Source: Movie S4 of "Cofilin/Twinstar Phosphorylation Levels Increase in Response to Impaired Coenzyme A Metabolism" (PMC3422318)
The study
The authors lower the activity of pantothenate kinase (dPANK/Fbl), the first enzyme of coenzyme A synthesis, in cultured Drosophila S2 cells by RNAi or with an inhibitor, and examine cell shape and actin regulation. They also study human neuroblastoma cells. Pantethine is a compound added to the medium that, in their earlier work, restored coenzyme A levels in dPANK/Fbl-depleted cells.

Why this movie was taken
It is one of four live recordings comparing control and dPANK/Fbl-depleted S2 cells, with and without pantethine. Here the cells received control RNAi plus pantethine. They were seeded in a glass-bottom dish coated with concanavalin A, a coating used to induce S2 cells to flatten and spread. Single-panel phase contrast, no fluorescent marker, 63x glycerol-immersion lens; one frame every 20 s for 20 min (60 frames). Time since seeding is not stated; no scale bar is given for the movie.

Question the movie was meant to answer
How do control cells given pantethine behave on this surface, in their shape, edges and lamella, over the recording?

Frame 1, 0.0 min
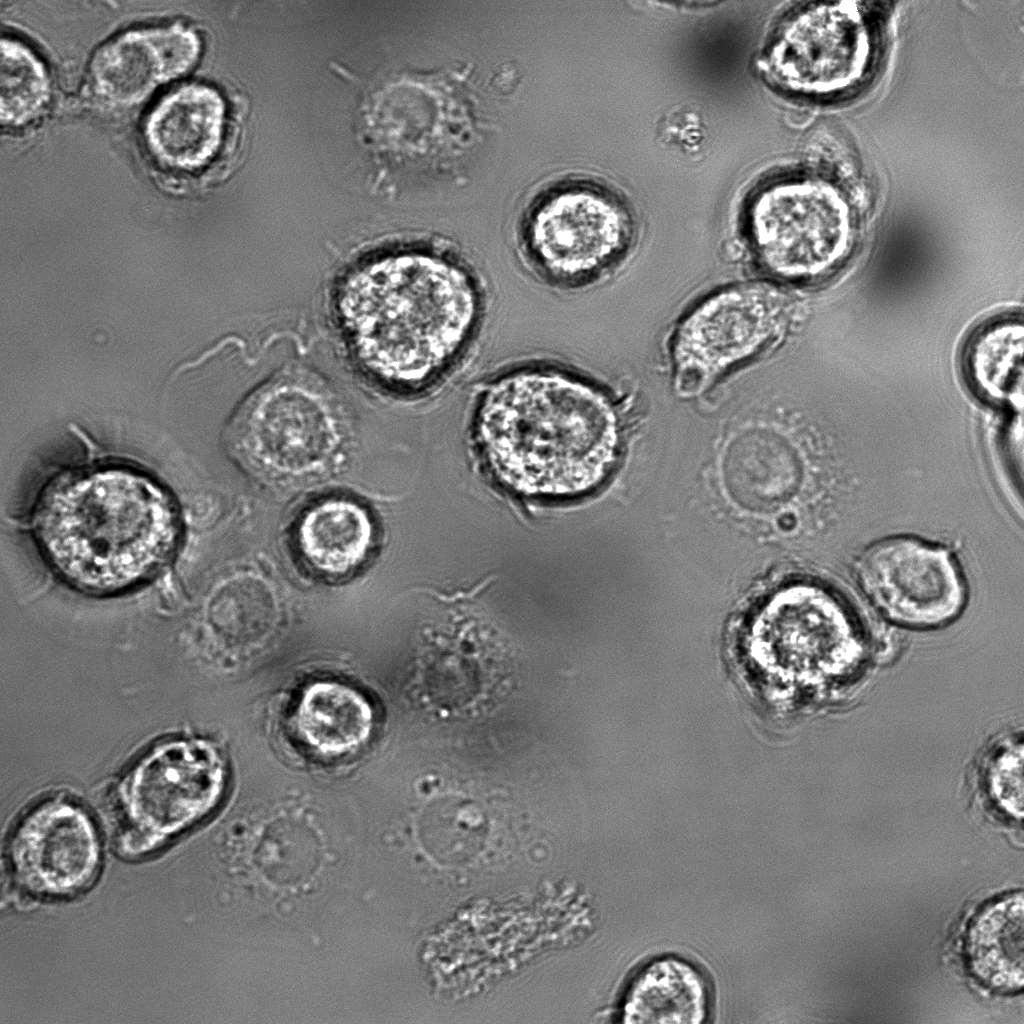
S2 cells are haemocyte-like cells from *Drosophila* embryos that normally attach loosely. Concanavalin A binds mannose-rich glycoproteins on their surface and holds the membrane to the glass. In other work on this substrate, Arp2/3, activated by SCAR, builds branched actin at the cell edge, while retrograde flow and cofilin-driven disassembly recycle it, so each cell flattens into a thin lamella around a thicker centre holding the nucleus and organelles. Here dPANK/Fbl is intact and pantethine is added, so the movie tests whether the supplement itself alters spreading or edge dynamics, giving a reference for the depleted cells.

The population is at mixed stages of spreading. Many cells are still tall and rounded, with strongly refractile, granular bodies and dark phase borders. Others have flattened until the nucleus shows as a pale disc ringed by granules, probably vesicles and other organelles, with a lamella so thin that it has almost no contrast. One flattened cell left of centre has a wavy, folded margin well beyond its body, probably a ruffling lamella edge. Several cells, including rounded ones, carry fine spikes that could be filopodia or retraction fibres; only motion will tell. The differences may reflect attachment time, cell size or health, and a single frame cannot show which cells are still spreading.

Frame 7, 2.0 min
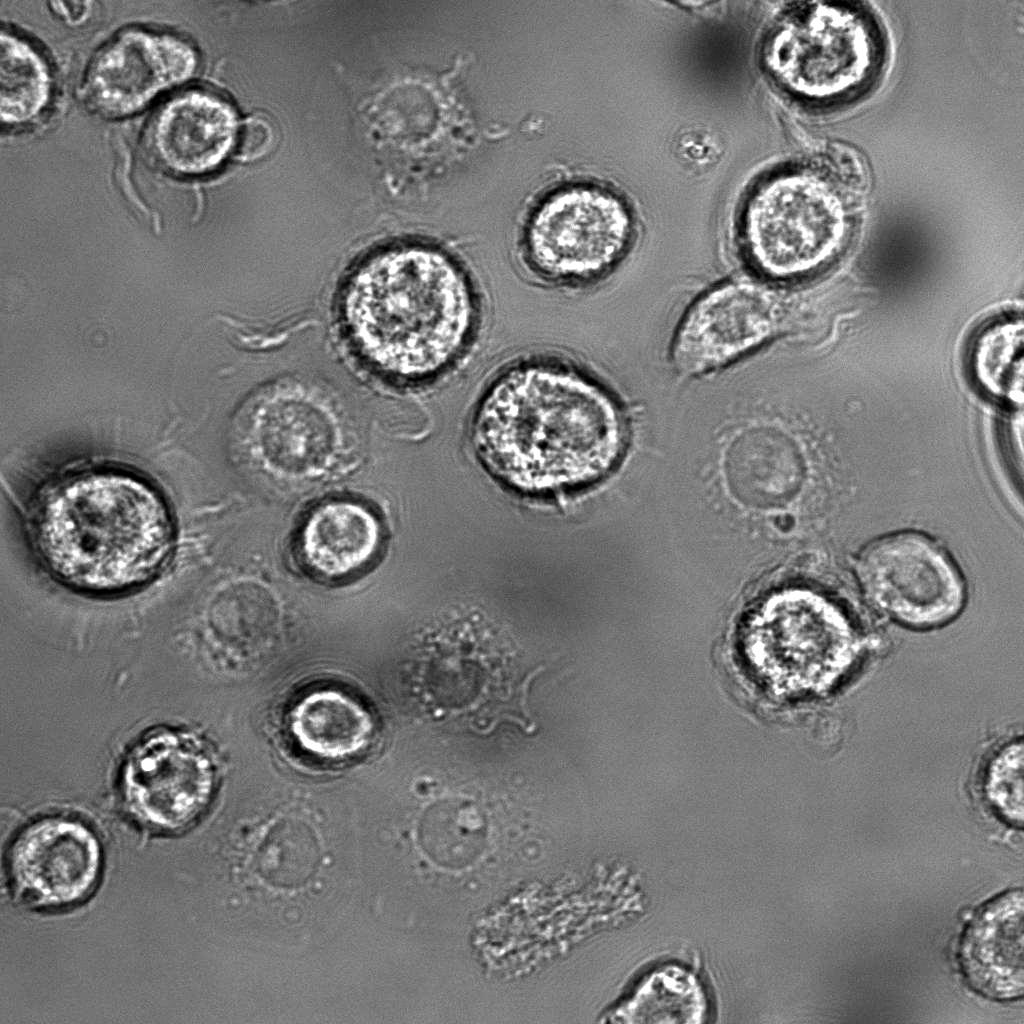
The flattened S2 cells keep remodelling their margins while their bodies stay anchored. Left of centre, the cell's long wavy fold breaks up and bunches while moving toward the body, and other folds appear and fade on its far side, while the nucleus and granule ring barely move. The flattened cell below centre loses the wavy, spike-tipped fold above it and raises a branched fold on its lower right by 2 min. This supports ruffling: probably local bursts of Arp2/3-driven assembly lift unattached lamella, then retrograde flow and disassembly collapse it. Fine projections on the large left cell also change within a minute, so they are unlikely to be static retraction fibres.

Thicker cells change too. At lower left, an elongated cell withdraws its tail from its neighbour and rounds up in little over a minute, probably by actomyosin contraction after adhesion is lost. At upper left, a cell pushes out a thin, smooth loop within 20 s and tightens it by 2 min, beside long new folds. The loop may be a bleb or a curled sheet of lamella. Intact dPANK/Fbl plus pantethine clearly permits rapid edge turnover.

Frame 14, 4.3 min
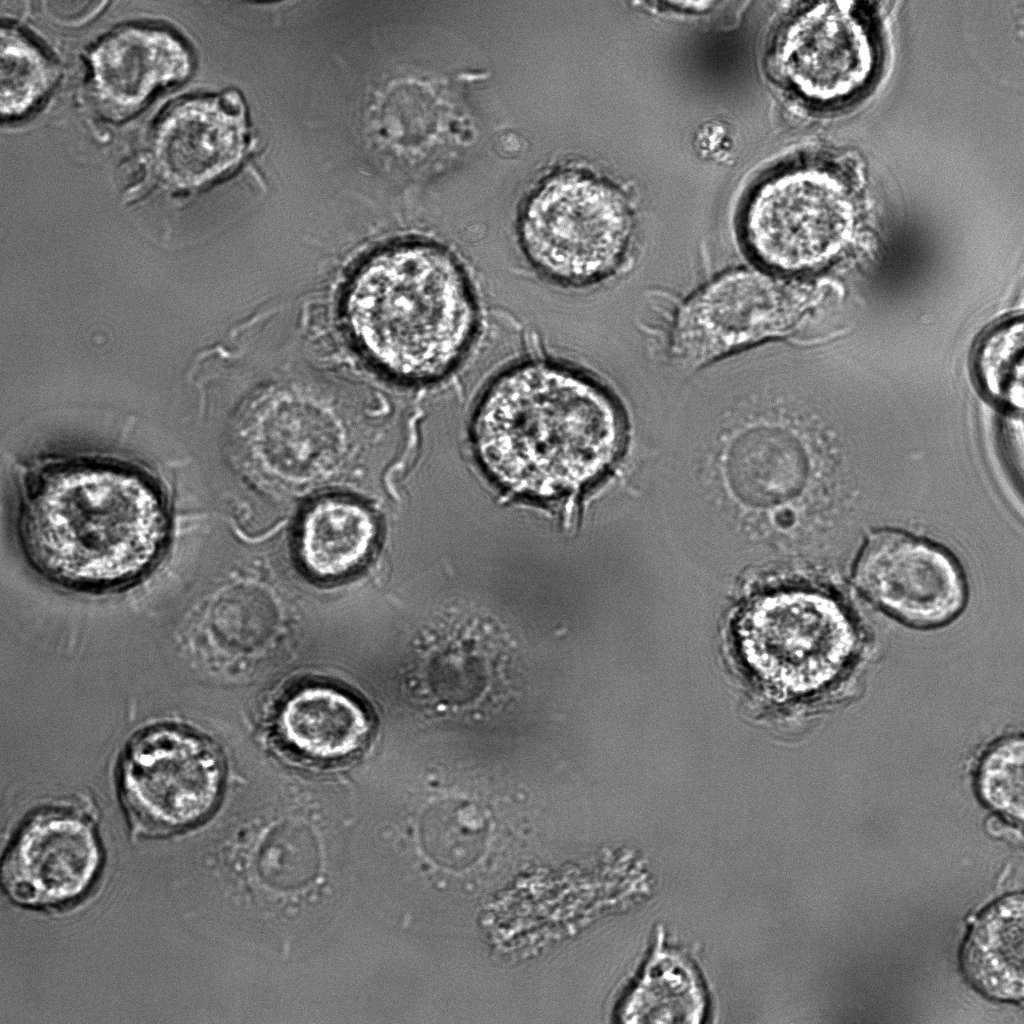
The S2 cells keep cycling through protrusion and collapse, and a few thicker cells now seem to be flattening. The flattened cell left of centre shows this most clearly: its folds do not simply die away but return along several sides of a wide lamella, with a long wavy one on its right by 4.3 min, while its nucleus stays put. Below centre, the branched fold is gone within about a minute, fitting short-lived, local actin assembly.

The upper-left cell's loop tightens into a bright knob with a dark centre by about 3 min. A second loop rises beside it and shrinks to a dark-centred ring by 4.3 min, as angular folds and spikes spread around the cell. A retracting bleb could do this, but so could a curled ruffle closing on itself. The elongated cell at upper right broadens its narrow end and sends out fine spikes there as folds gather at its other end. The round cell above centre loses its strong refractile rim and its nucleus becomes clearer, probably because it is thinning. The lower of two large central cells grows thick spikes but stays tall, so protrusion alone does not mean spreading.

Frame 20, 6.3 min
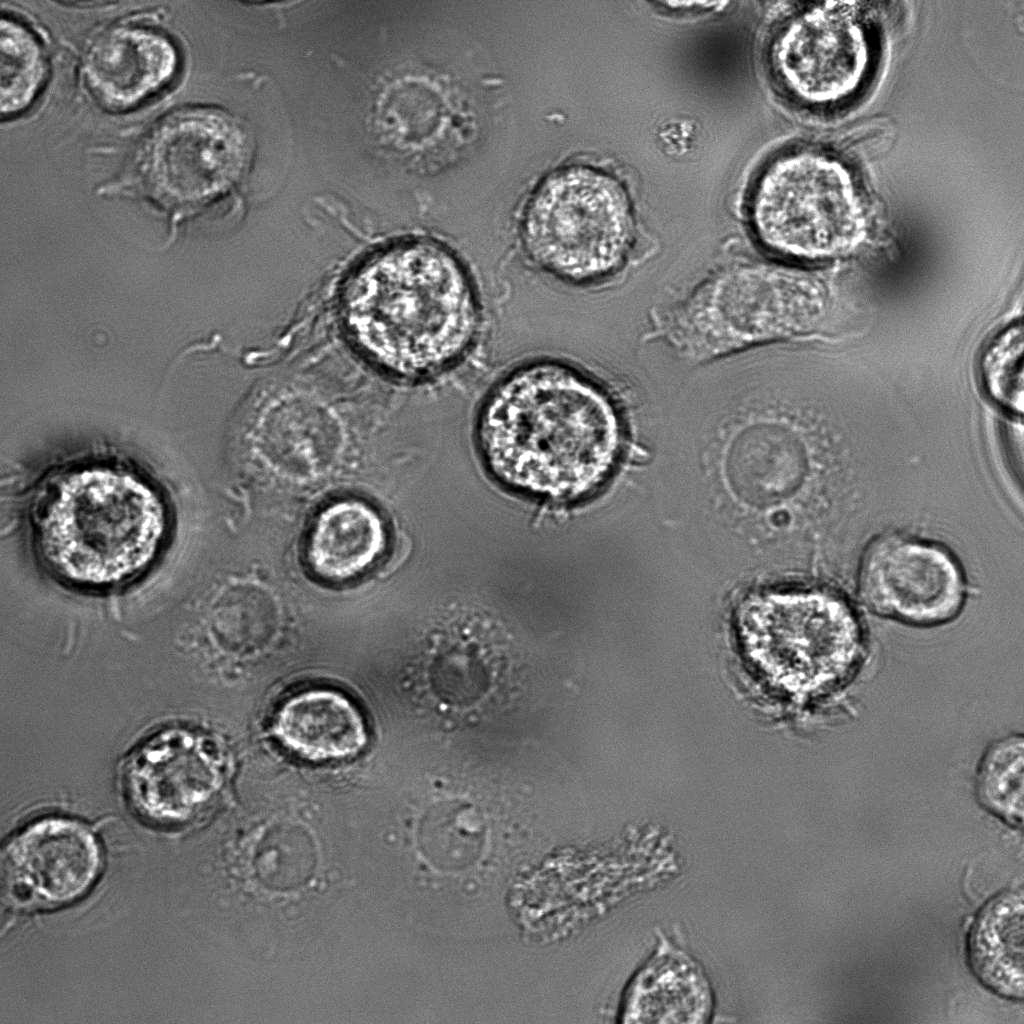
Two S2 cells now spread on the concanavalin A, strengthening the earlier hint that some thicker cells are flattening. The upper-left cell changes most: its dark, refractile rim fades soon after 4.3 min, its nucleus is clear, and by 6.3 min spikes and a faint lamella margin surround it. The dark-centred knob and ring left from its loops disappear by 5 min, so looping and folding came before spreading, though one cell cannot show they caused it. The elongated cell at upper right also thins and broadens as the folds at its far end subside, but one long side stays straight, probably held under actomyosin tension between adhesions.

The flattened cell left of centre shifts its ruffling: the long fold on its right breaks up within a minute, while those toward its upper left travel inward and gather into a thick, bright ridge, as retrograde flow would predict. The lower large central cell loses its upper spike and grows one on its right, yet stays tall. The fully flattened cell to its right barely changes, so edge activity differs widely between cells under the same treatment.

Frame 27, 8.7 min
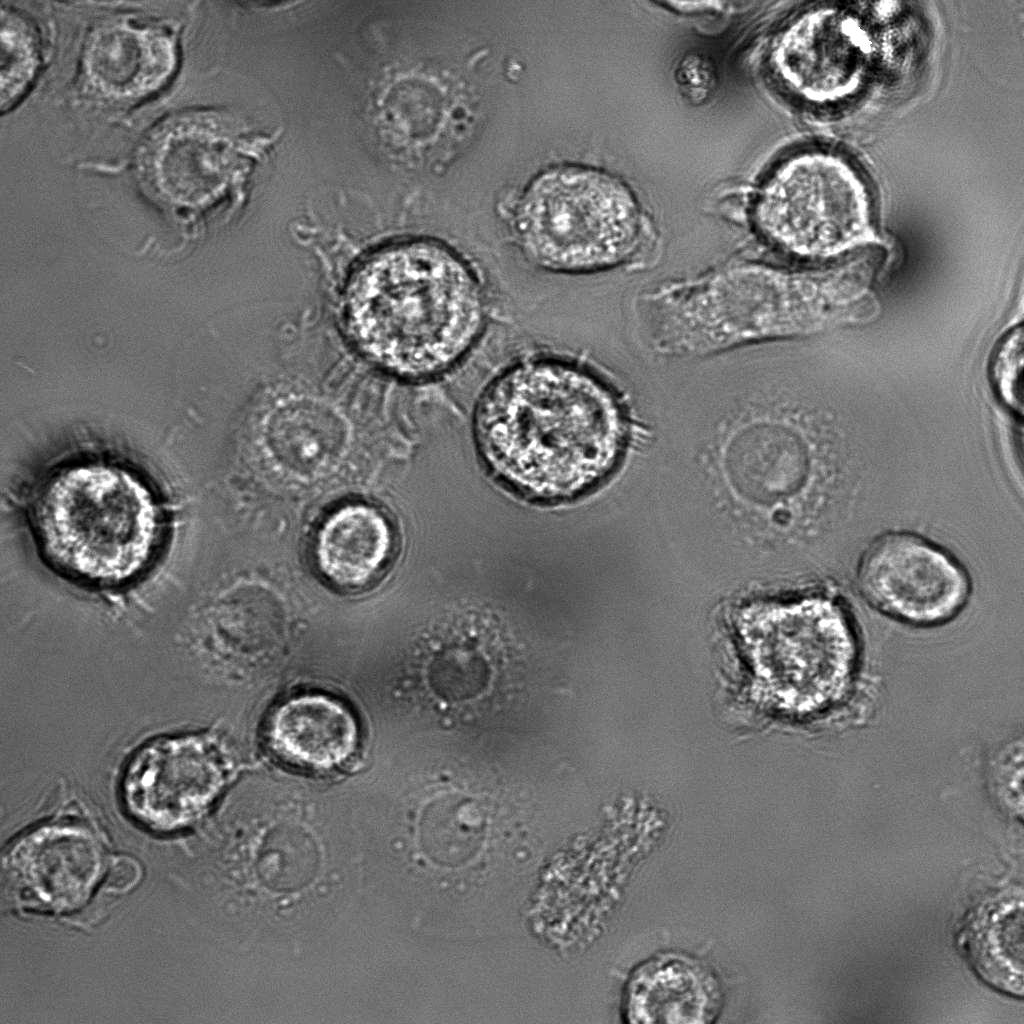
The S2 cells go on converting thick or spiky edges into lamella. A round cell at the right edge of the field completes the change: its dark rim fades from about 5 min and is nearly gone by 8.7, leaving scattered granules in a flat sheet. At the left end of the elongated upper-right cell, spikes persist until about 8 min, then within 40 s a broad, smooth margin spans the space they framed. Probably branched actin filled in between filopodia, which suggests these spikes helped lay out the advancing edge rather than trailing behind it.

The upper-left cell, already flat, raises thick folds around its right side from 7 min, so flattening does not end ruffling. At the lower-left edge, a cell starts to lose its rim and throws out a wide, thin loop at about 7.7 min that shrinks to a small ring by 8.7, much like the upper-left cell's earlier loops. The round cell above centre widens into an oval with small lobes at both ends.

Left of centre, the thick ridge is gone by 8 min and a short-lived fold forms on the opposite side. The upper large central cell, still tall, grows a row of nearly parallel spikes along its underside. The flat cell at right remains quiet, perhaps because its spreading is complete.

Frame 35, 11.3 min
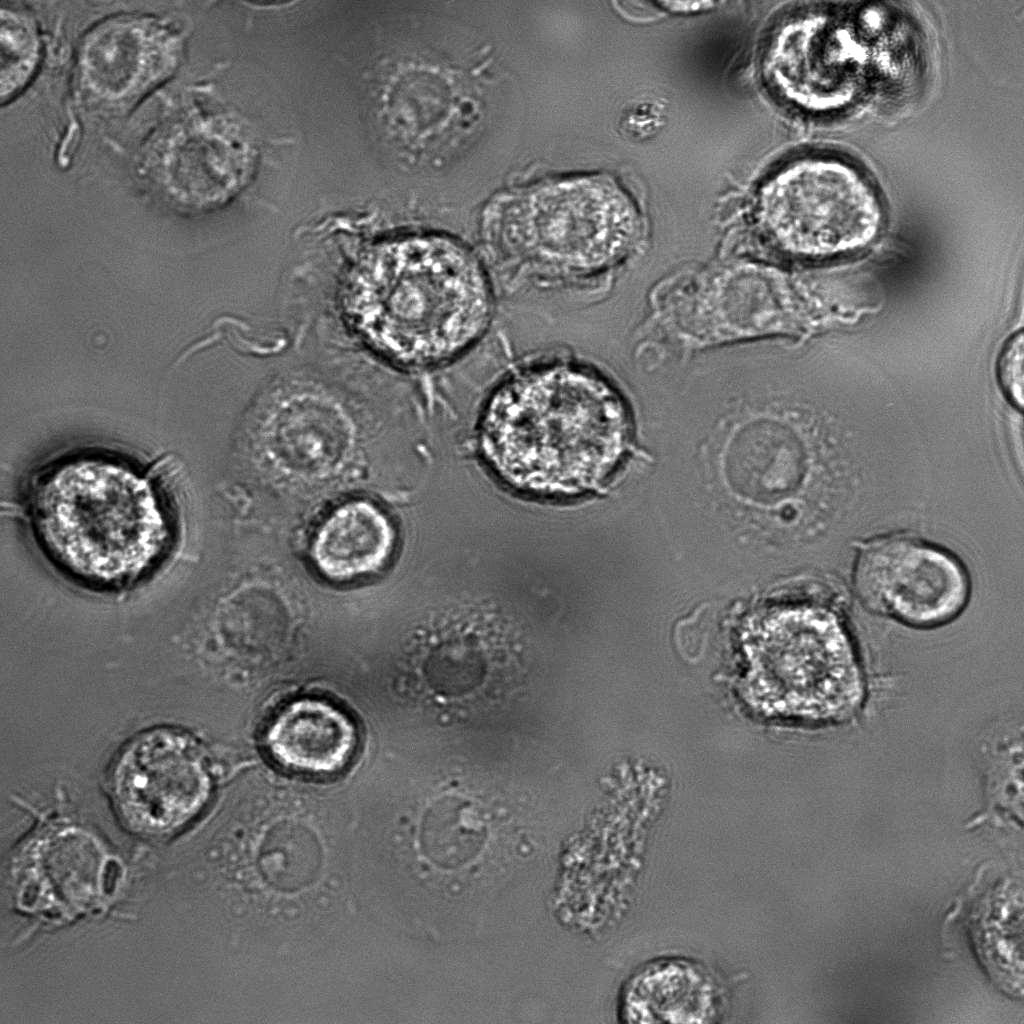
More S2 cells are now entering the spreading phase. The oval cell above centre changes most: folds appear toward its large neighbour by about 9.7 min, then wrap much of its perimeter by 11.3 min as its dark rim breaks up. Branched actin is probably pushing lamella out faster than it can attach, so the excess lifts and folds. This cell has shown no loop or bleb, so neither is a required prelude to flattening.

The cell at the lower-left edge flattens too, losing much of its rim as spikes fan from its top. Its shrunken loop gains a dark centre by about 9.7 min and becomes dark-rimmed ovals at the cell margin from 10 min. A curled ruffle may have closed over fluid, as in macropinocytosis, though phase contrast cannot show sealing. The once-elongated cell beside it puts out a folded fan and withdraws it, but keeps its rim.

The upper-left cell gathers its folds into one spike, loses it by 11 min, and settles flatter. Left of centre, a new ruffle begins as a short fold near 10 min and lengthens along the lamella edge within a minute, suggesting that assembly or detachment spreads laterally. The elongated upper-right cell's smooth margin crumples into folds. Both large central cells rearrange their spikes; the upper one's rim begins to thin.

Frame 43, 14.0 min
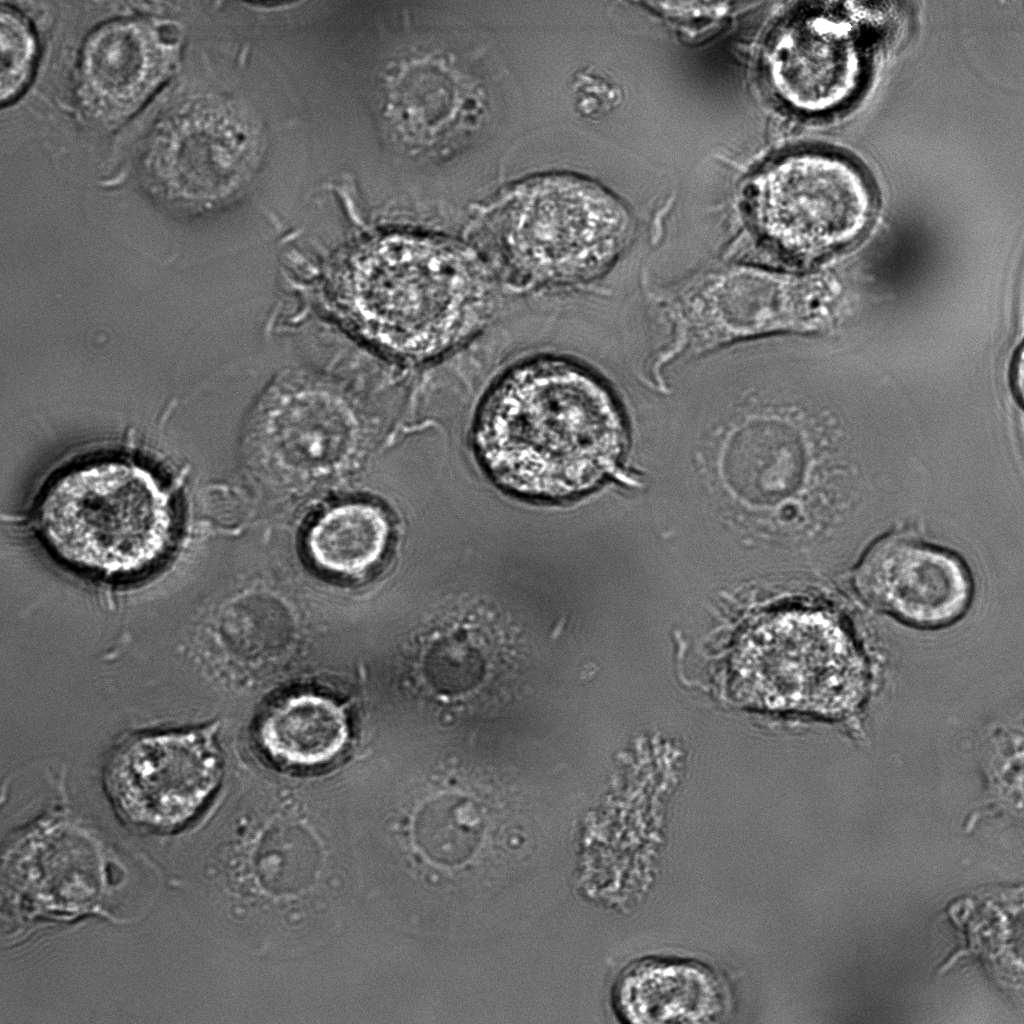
Large cells are now entering spreading too. The upper of the two large central S2 cells, whose dark rim was already thinning, becomes angular from about 12.3 min as spikes and thick folds multiply, mainly on its left, and its rim keeps weakening. Probably its cortex is yielding to branched-actin protrusion and adhesion. The lower one sheds most of its spikes, keeps one at its lower right and stays tall, so size alone does not set the timing.

The oval cell's folds largely subside into a smoother margin, as expected if excess lamella is retracted or attaches. The cell at the lower-left edge loses its dark ovals by 12 min but repeats the sequence: a second small loop rises at 11.7 min, tightens, and leaves another dark body at the same margin by about 13.3 min. Its top spikes persist, and a faint lamella edge shows beyond the dark body at 14 min. The elongated upper-right cell ruffles strongly at its left end while its right end pulls in.

Left of centre, the spread cell's right-hand ruffle lengthens by 11.7 min, thickens by 12.3 while sweeping inward, then shortens and branches, another cycle within two to three minutes.

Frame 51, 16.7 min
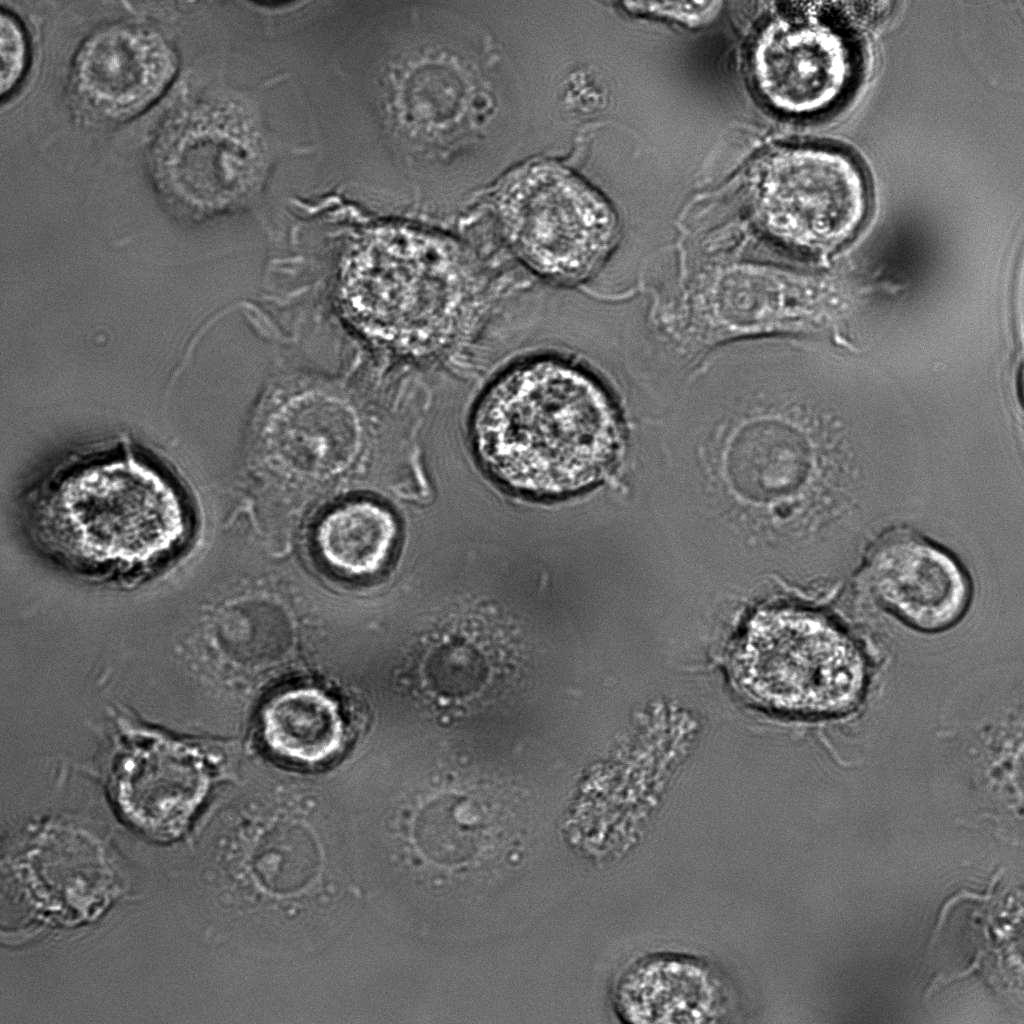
The upper large central S2 cell keeps flattening. Its dark rim thins and breaks up further, its left-hand folds sink into a thin, wrinkled sheet, and short spikes line its lower side. Just beyond, a smooth, faint arc sharpens from about 15.7 min. It curves around the spread cell left of centre, where that cell's edge showed before, so it is probably that cell's lamella margin. The margin crept outward slightly until about 15 min and then held its place, as expected where assembly balances retrograde flow or the edge is attached.

Flattening can be one-sided. The upper-right round cell keeps its dark rim on the right, while its left side, folded since about 10 min, now sends out longer folds and spikes, suggesting that actin assembly is polarised. The once-elongated lower-left cell becomes angular, with folds along its top. The lower large cell loses most of its last spike and stays tall.

Spreading is not one-way. The angular cell at lower right sheds its outer folds and starts to round up, perhaps as cortical tension wins over weak adhesion. The lower-left edge cell's faint lamella crumples into thick folds, its second dark body is gone after 15 min, and it settles flat. Left of centre, the right-hand ruffle rebuilds by 15.3 min, then fragments.

